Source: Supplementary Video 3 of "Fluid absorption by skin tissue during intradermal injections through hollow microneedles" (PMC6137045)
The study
The authors inject water through a single hollow nickel microneedle (700 µm high, 100 µm lumen) into excised, stretched pig abdominal skin and image the tissue in real time by optical coherence tomography (OCT).

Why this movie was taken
It is a 10x slowed version of the initial part of one injection (Inj1). Water is supplied at 100 kPa input pressure and the inserted needle is retracted by 0.3 mm. Single panel: one vertical cross-section at about the middle of the needle, which enters from above. The skin's upper surface is the stratum corneum; a transparent PDMS backing holds the skin from below, and OCT images through it, so signal weakens upwards. No dye: grey level is light backscattered by tissue; water and other non-scattering regions look dark, and fluid movement is not recorded directly. Acquired at 17.2 frames/s (58 ms per frame), played at 1.72 frames/s. No clock is printed. Scale bar 0.5 mm.

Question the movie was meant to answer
Does the skin around the needle change during the injection and, if so, where, when and how?

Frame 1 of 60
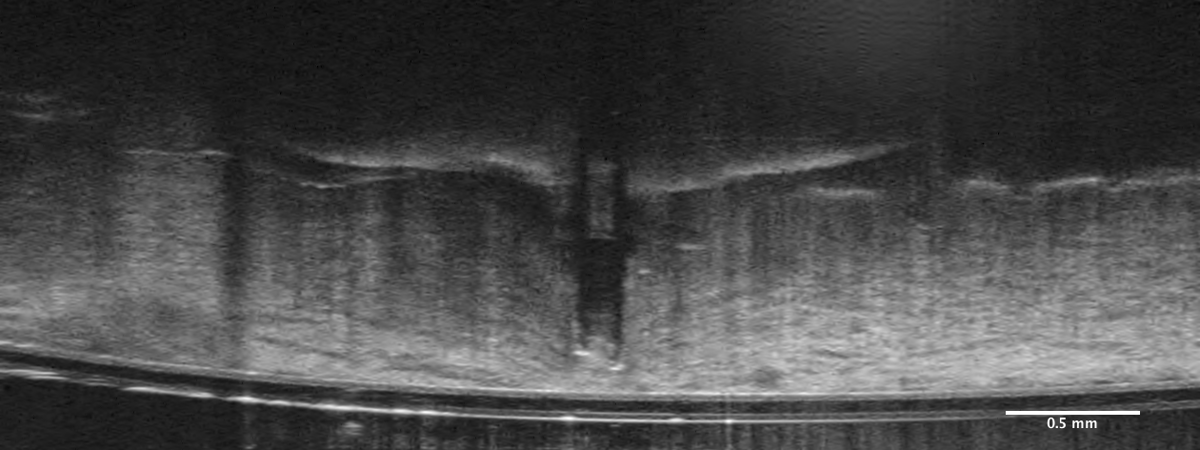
Skin is a layered barrier: a thin, dead, almost watertight stratum corneum over the living epidermis, and beneath it the dermis, a dense network of collagen and elastic fibres in a hydrated proteoglycan gel. The fibres supply most of the backscatter here, giving the grainy, faintly layered bright tissue that rests on the PDMS backing. Injected water must squeeze through the narrow spaces between fibres, so dermis normally resists flow; if pressure pushes the fibres apart, its permeability rises. This skin is excised, so no blood or lymph flow can carry water away. The experiment asks whether water at 100 kPa only seeps through the matrix or visibly deforms it.

The tissue is already loaded mechanically. The nickel shaft forms a dark column, and bright points probably mark its tip, with only about 0.1 mm of dermis left between it and the PDMS in skin roughly 0.8 mm thick elsewhere. Dermis trapped there is probably compressed. The bright bands beside the shaft lie 0.7 mm above the tip, the full needle height, so they are probably the needle base; the skin surface is the fainter line beneath their outer ends. The dark wedge under the base next to the shaft may be a gap over dimpled skin, because stretched skin bends before it is pierced, although shadowing could also darken it. The paler core lies within the lumen. No fluid-filled space is obvious in the dermis.

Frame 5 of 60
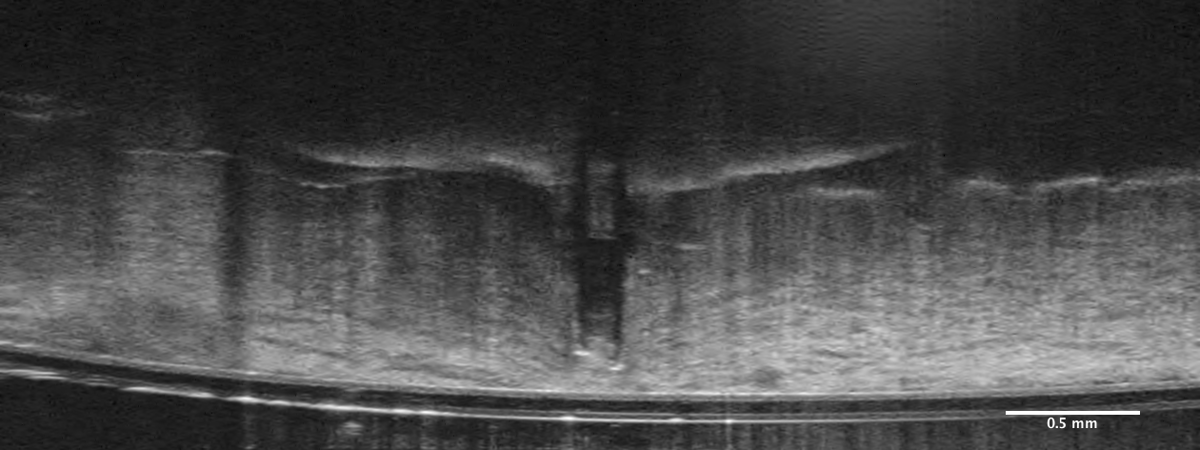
The skin holds its shape over this interval of about 0.23 s. The skin surface neither sinks nor rebounds, and the dermis around and below the tip keeps the same scattering grain and thickness above the PDMS, so the fibre network is not visibly being pushed apart. The sharp lower edge of the paler core inside the needle, possibly an interface within the lumen, also stays put, giving no sign of a moving fluid front.

Either water has not yet begun to leave the tip, or it is entering too slowly to deform the matrix. Dermis squeezed between the opening and the PDMS could resist flow in this way, but these frames cannot separate that from pressure not yet having reached the tip. Even clear water seeping between fibres would have to do so without shifting them, because the fine speckle of the dermis stays almost identical from frame to frame. This steady state gives a baseline: later displacement or loss of scattering must exceed the slight flicker seen here.

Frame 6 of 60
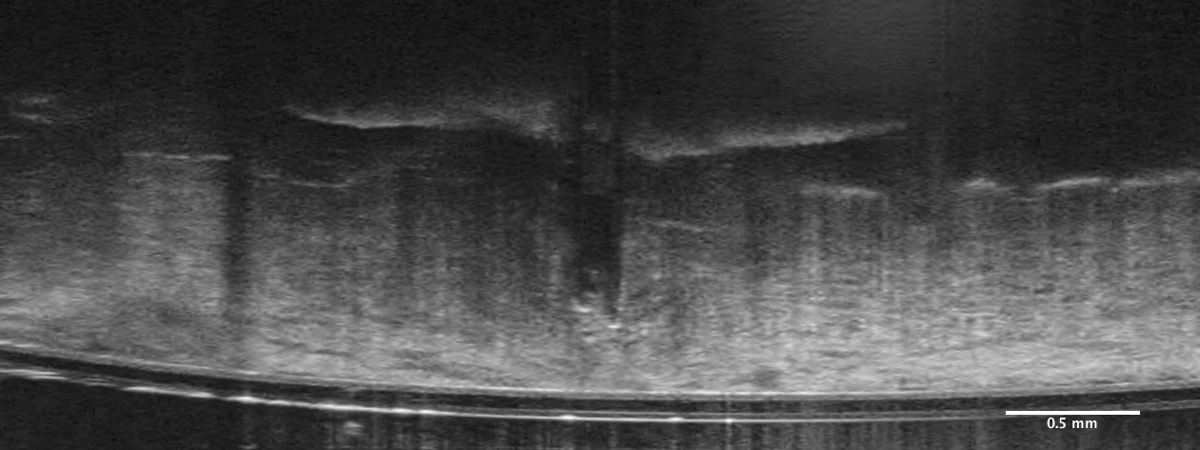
The needle is being withdrawn, and the compressed dermis springs back behind it. Within one frame (58 ms) the tip markers rise by roughly 0.16 mm, about half the planned 0.3 mm retraction, and the needle base rises with them. The vacated space shows grainy scattering tissue rather than a dark, water-like pocket, so stretched fibres have probably recoiled to close it. A small reflector beside the shaft also rises, by less than the tip, so friction or elastic rebound is moving nearby tissue too.

The recoil reaches far beyond the needle track. The fine grain of the dermis, unchanged until now, is rearranged through almost its whole thickness and out past a millimetre on both sides, although the distant surface moves by no more than about 0.015 mm and the PDMS holds. Stretched skin is one continuous fibre sheet, so releasing it at one point lets strain relax over a wide area.

Unloading the fibres should lower resistance at the opening, but nothing shown here requires injected water. The pale core's lower edge rises together with the needle, so it is not a fluid front moving through the lumen. The darker zone beside the shaft could be lifted tissue, a gap or shadow.

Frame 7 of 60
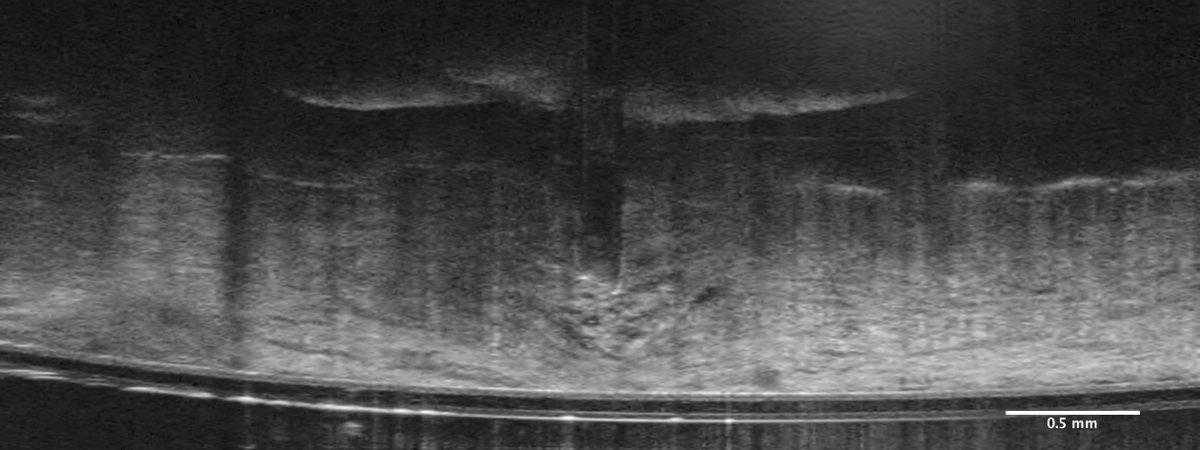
The dermis below the tip is now opening into small spaces, the first sign that water is probably forcing its fibre network apart. In 58 ms the needle rises a further 0.12 mm or so, nearly completing its retraction. Small dark pockets separated by brighter strands appear across the vacated path and in tissue beside it, where scattering was much more uniform one frame earlier. A separate oblique cleft opens about 0.3 mm to the side, so the change is not just an unfilled needle track.

Likely, unloading the compressed dermis let pressurised water leave the lumen and collect where fibre bundles part most easily, giving scattered pockets rather than one cavity. Such openings would raise local permeability. Because withdrawal is still under way, tension or suction could also have opened them; their persistence or growth once the needle stops would favour injection. The PDMS side stays put, so any added volume is still too small or local to displace it visibly.

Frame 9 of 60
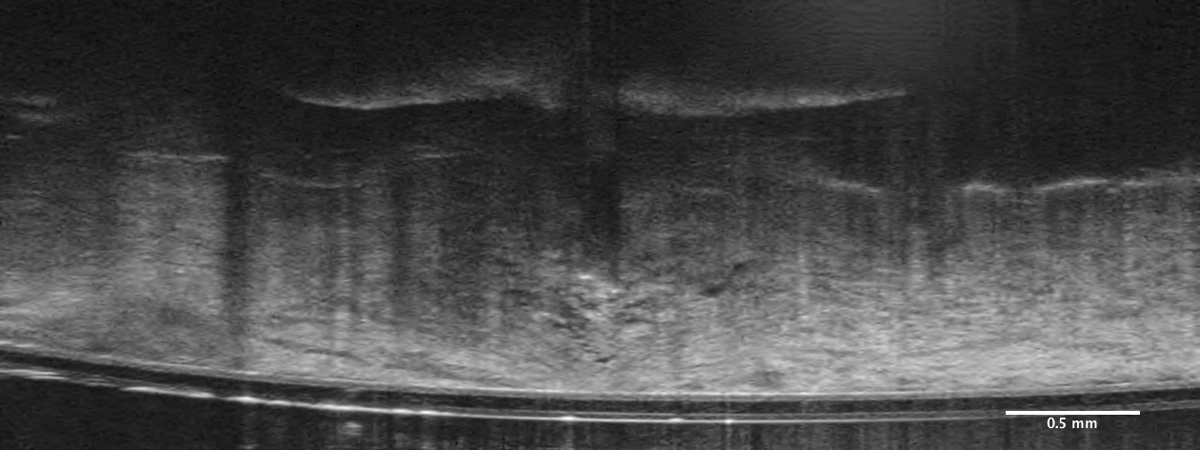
The injected dermis is now holding its small spaces open and extending them sideways, although the tip has all but stopped moving. This strengthens the case for water under pressure, because openings made only by the needle's pull should stop growing or close once that pull ends. Over about 0.12 s, the oblique cleft beside the tip lengthens from about 0.1 to 0.2 mm, outward and up toward the surface, while the pockets below and on its other side rearrange without merging. Water is probably following the weakest planes between fibre bundles rather than filling a single cavity.

Faint reflectors beneath the needle base, probably the skin surface, rise by about 0.04–0.05 mm on both sides, while the tip hardly moves and the PDMS side stays flat. The skin may be swelling toward its free surface, away from its backing. Delayed elastic rebound from the indentation could contribute, so this rise does not measure absorbed volume.

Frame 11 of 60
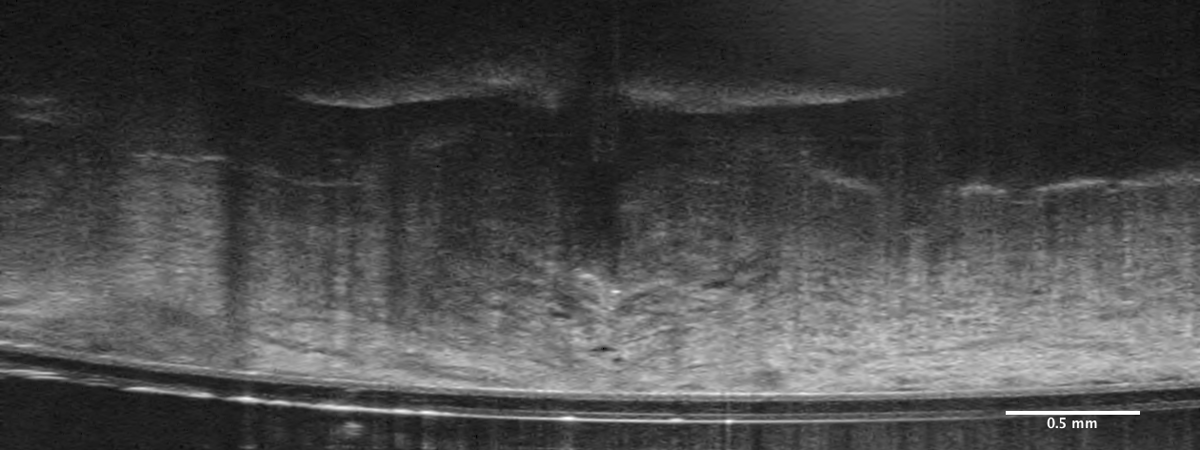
The injected dermis is swelling upward and spreading into flattened layers while the needle stays still. Over 0.12 s a speck about 0.25 mm below the tip widens into a dark, lens-shaped slit roughly 0.1 mm across, and a smaller one opens beneath it by the end. The first slit rises about 0.04 mm toward the stationary tip markers, so tissue between it and the flat PDMS is thickening, probably as water separates fibre bundles there.

Faint reflectors on both sides of the needle, probably its depressed skin surface, rise another 0.04 mm while distant skin barely moves. Such local swelling with no needle motion weakens suction as the cause, though delayed elastic rebound remains possible.

The lateral cleft is now thinner and more nearly parallel to the skin, amid fine streaks. Water is probably redistributing among many planes as some openings narrow. The dark column above the tip also broadens to one side, which could be fluid beside the shaft or shadowing.

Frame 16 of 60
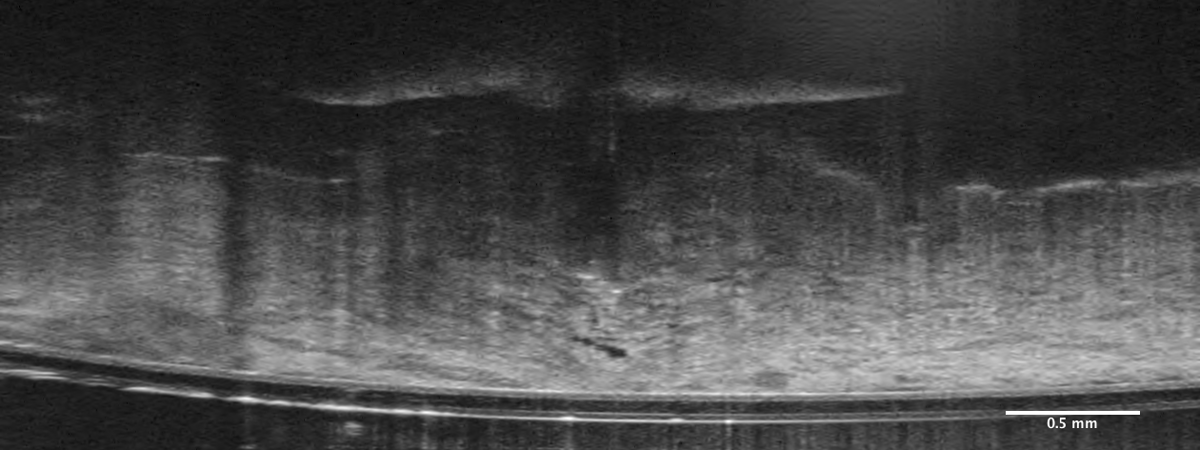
The injected dermis is now concentrating its opening into one deeper plane instead of many small ones. Over about 0.17 s the first slit thins and drifts upward while the smaller one beneath it widens. The two then link into an oblique cleft about 0.2 mm long, roughly 0.2 mm below the tip, which changes little over the last 0.1 s. Water under pressure probably broke or bent aside the fibre strands between them.

The swelling is uneven with depth. In the whole interval since the last note, tissue at the level of the cleft rises by about 0.03 mm, while tissue at the tip and just above the PDMS hardly moves. So the layer beneath the cleft is thickening and the layer between cleft and tip is being squeezed against the needle. That squeeze probably helps explain why the dark pocket beside the tip and the earlier lateral cleft fade into grainy tissue: their water may have been pressed into the matrix or outward, although they could also have shifted out of this section.

Surface reflectors flanking the shaft rise another 0.03-0.04 mm with the tip still. Swelling toward the free surface therefore probably continues, though slow rebound from the indentation is not excluded. The cleft's steady size does not show that flow has stopped.

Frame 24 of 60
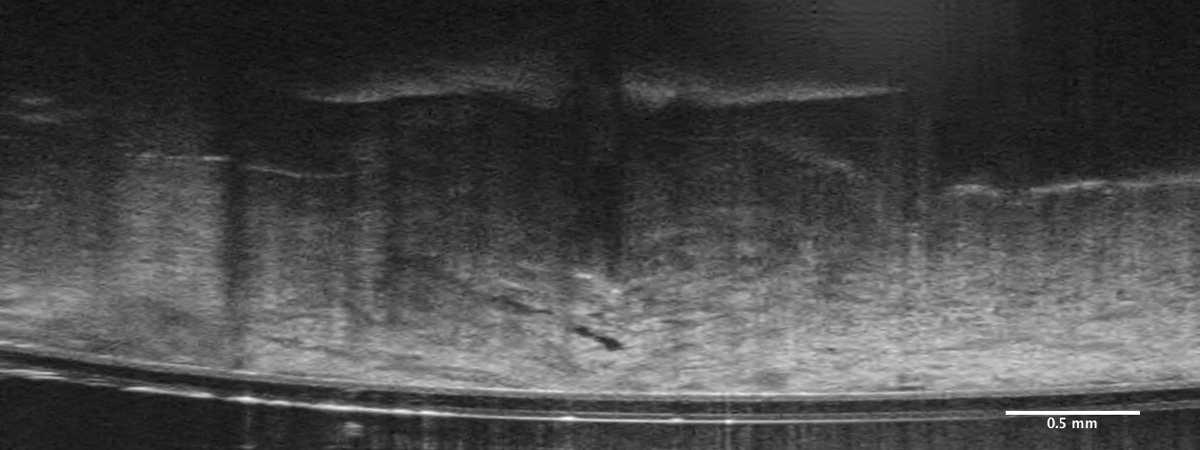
The injected dermis is now extending its split away from the tip, along planes that slope outward and upward. During the first 0.17 s of this 0.46 s interval, a faint streak to one side darkens almost in line with the deep cleft, and together they span roughly 0.5 mm. Grainy tissue then separates them again, leaving a second cleft about 0.2 mm long. The two may connect outside this section, or fibre bundles may bridge them. A smaller slit also opens between the tip and the deep cleft.

Fine streaks rise away from the tip on both sides, probably because water follows collagen layers that the needle bent downward. Tissue moves along the same lines: a wedge shaped like a V, lowest under the tip, rises by about 0.03 mm at the level of the deep cleft while the needle and PDMS stay still. The layer beneath is therefore still thickening, and the dermis between cleft and tip is still being squeezed. The skin surface rises by about 0.02-0.035 mm on both sides of the shaft.

New openings this long after withdrawal favour continued water supply over suction, although the pace has slowed.

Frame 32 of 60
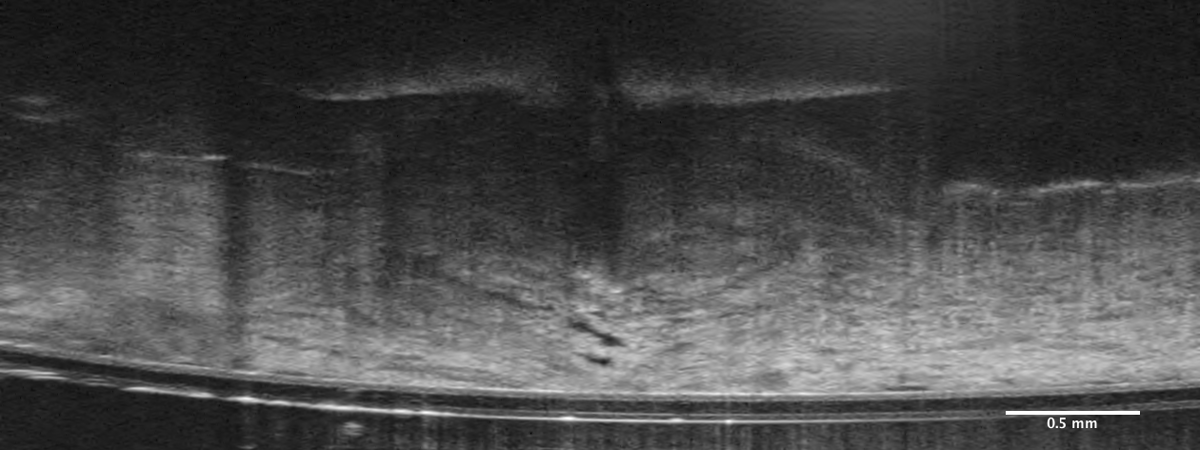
The injected dermis is splitting again, now at a deeper level, so its swelling is adding layers downward rather than enlarging one cavity. Beneath the existing cleft, a faint slit appears after about 0.17 s, then darkens and widens to roughly 0.1 mm by the end, only a little over 0.1 mm above the PDMS. The older cleft rises about 0.02 mm while the tip and backing stay still, as expected if water separates fibre bundles below it. This repeats the earlier pattern of a slit opening under one that is moving upward, and it moves the plane of separation farther from the tip.

Pressure probably reaches the deeper plane through gaps outside this section, because intact-looking tissue lies between the two openings; an existing cleft shifting into view is also possible. The lateral cleft narrows somewhat, perhaps losing water to finer spaces or to the new plane. Fine streaks flanking the tip now slope more visibly upward and outward. The skin surface rises by another 0.01-0.02 mm on both sides of the needle, about half as fast as in the previous interval, consistent with slow continued swelling.

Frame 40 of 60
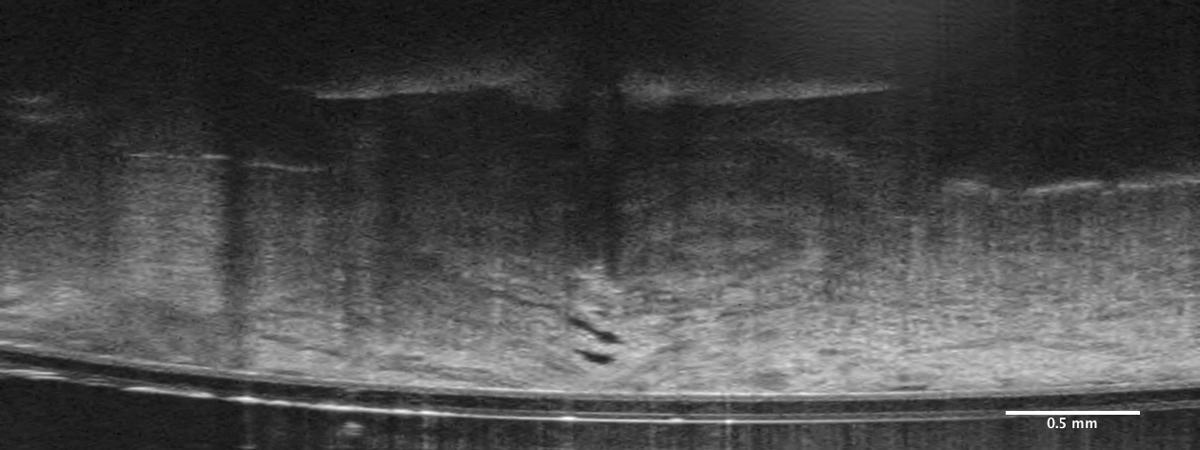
The injected dermis is enlarging existing splits instead of opening many new ones, so water is probably following paths it has already loosened. Over 0.46 s the deepest slit grows from about 0.1 to 0.13 mm long and nearly doubles in area, while rising by only 0.01-0.02 mm. The cleft above it barely changes, and intact-looking tissue still separates the two.

The lateral cleft goes the other way: it thins steadily to roughly half its earlier dark area, while keeping its place. Opening is thus shifting from the plane beside the tip to the deepest plane below it, as if the newest split takes the water and the older one is squeezed or drained. At its inner end, however, the grainy gap to the deep cleft darkens late in the interval. The two form a thin chain of about 0.5 mm for a frame or so, which partly breaks up again at the end. Fibre bundles may still bridge the junction, or the link may lie mostly outside this section.

The needle and PDMS side hold still, while surface reflectors on both sides rise by 0.01-0.02 mm, consistent with slow swelling toward the free surface. Growth of a split so long after retraction makes continuing water supply likelier than elastic rebound alone.

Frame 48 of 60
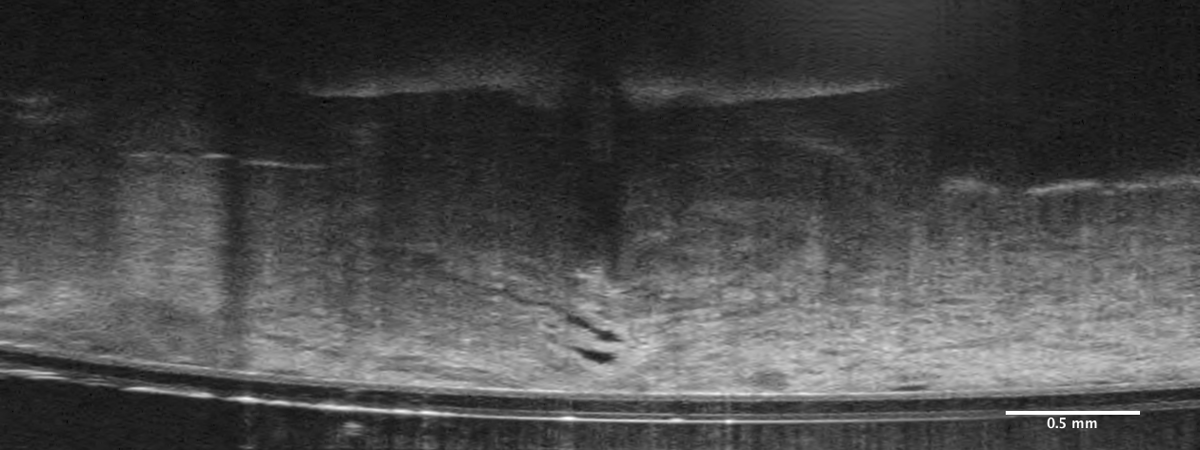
The injected dermis is now joining its separate splits into one longer path that slopes outward and up from beneath the tip. Early in this 0.46 s interval the lateral and deep clefts are still a broken chain. In the second half the junction darkens, and by the end a thin, nearly continuous line runs roughly 0.6-0.7 mm. Water pressure has probably parted the fibre bundles bridging this already loosened plane, although a link shifting into the section would look similar. The joined path could carry water sideways more easily than the surrounding matrix.

The deepest slit lengthens slightly, to about 0.15 mm, and rises by only about 0.01 mm, still separated from the cleft above by scattering tissue. Dermis close to the tip has now almost stopped rearranging. What still changes from frame to frame is mainly the weakly imaged upper tissue and a thin V-shaped band that passes just beneath the deepest slit, about 0.3 mm below the tip, and climbs outward on both sides. This band is probably where fibres are still separating, so the active edge of the injection has moved away from the needle. The skin surface rises by another 0.01-0.02 mm on both sides while the tip and PDMS stay still.

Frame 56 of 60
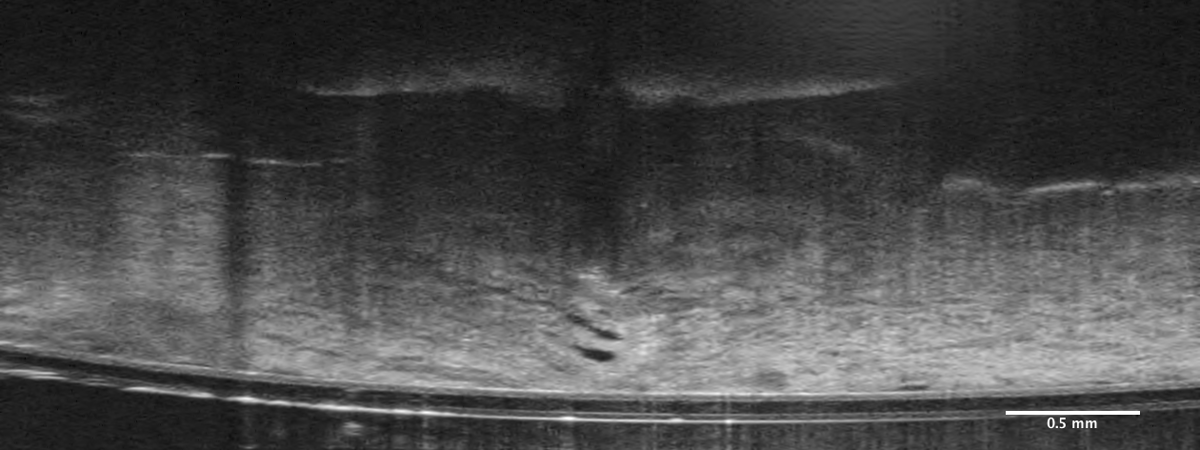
The injected dermis now changes slowly, but it has not stopped swelling. Its two main clefts below the tip stay open for about 0.46 s, with the deepest still about 0.15 mm long and tissue still bridging the gap between them. Continued pressure in the fluid probably props these fibre bundles apart, though slow drainage through the resistant matrix could also keep them open for this long. The cleft above narrows slightly as the deepest one holds, as expected if opening continues to shift away from the tip.

The lateral path remains a thin, nearly continuous line to the deep cleft through the whole interval. The loosened plane has therefore stayed joined for more than half a second, so this link is steadier than the brief contacts seen earlier.

Tissue beneath the tip still rises by about 0.005 mm, and the skin surface beside the needle by about 0.005-0.01 mm, while the tip and the PDMS stay still. The thin V-shaped band below the deepest slit is also still rearranging. These movements are small but all in the same direction, so water is probably still entering at the edge of the loosened region. Fluid itself is not imaged, and late elastic relaxation could contribute.

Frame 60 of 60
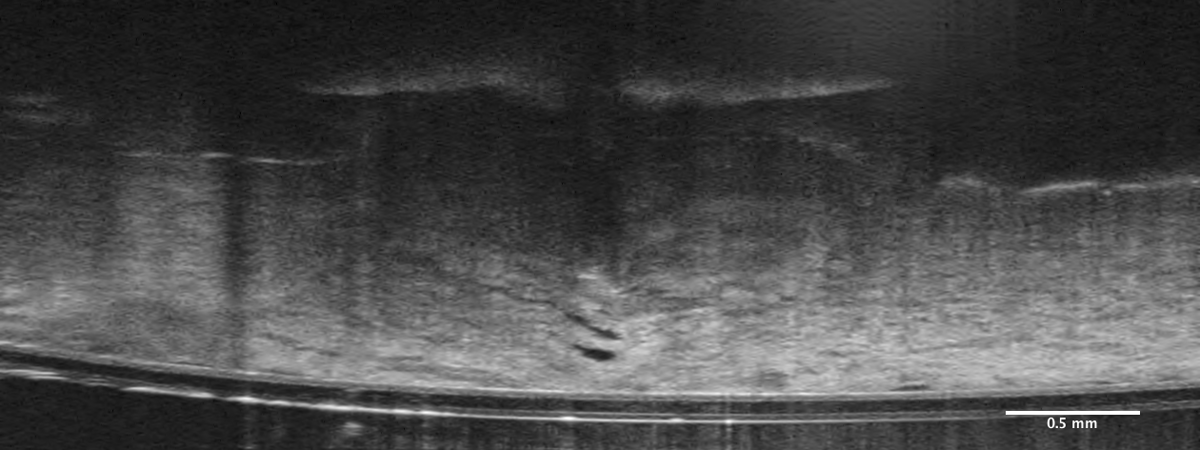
The injected dermis nearly holds its new shape over this last 0.23 s. The two clefts below the tip keep their position to within a few micrometres, about 0.2 and 0.15 mm long, with scattering tissue still between them. The lateral path stays faint, and its junction with the deep cleft pales a little in the last two frames, too briefly to call a closure. The skin surface and the tissue under the tip creep upward by only a few micrometres, hardly visible in so short a time, but at about the same slow rate as in the half second before. Swelling has therefore slowed greatly without clearly ending: pressure in the fluid probably nearly balances the elastic pull of the separated fibres while water still seeps outward.

Over the whole movie, then, the skin does change. It stays still until retraction, recoils widely and opens within about 0.1 s as the dermis is unloaded, and then slows over roughly 3 s. Separation starts around the tip and moves away from it, into deeper and more lateral fibre planes, while older openings near the tip are squeezed shut and the surface swells toward its free side. The pattern favours water parting the matrix over rebound alone, but cannot show how much water was absorbed.

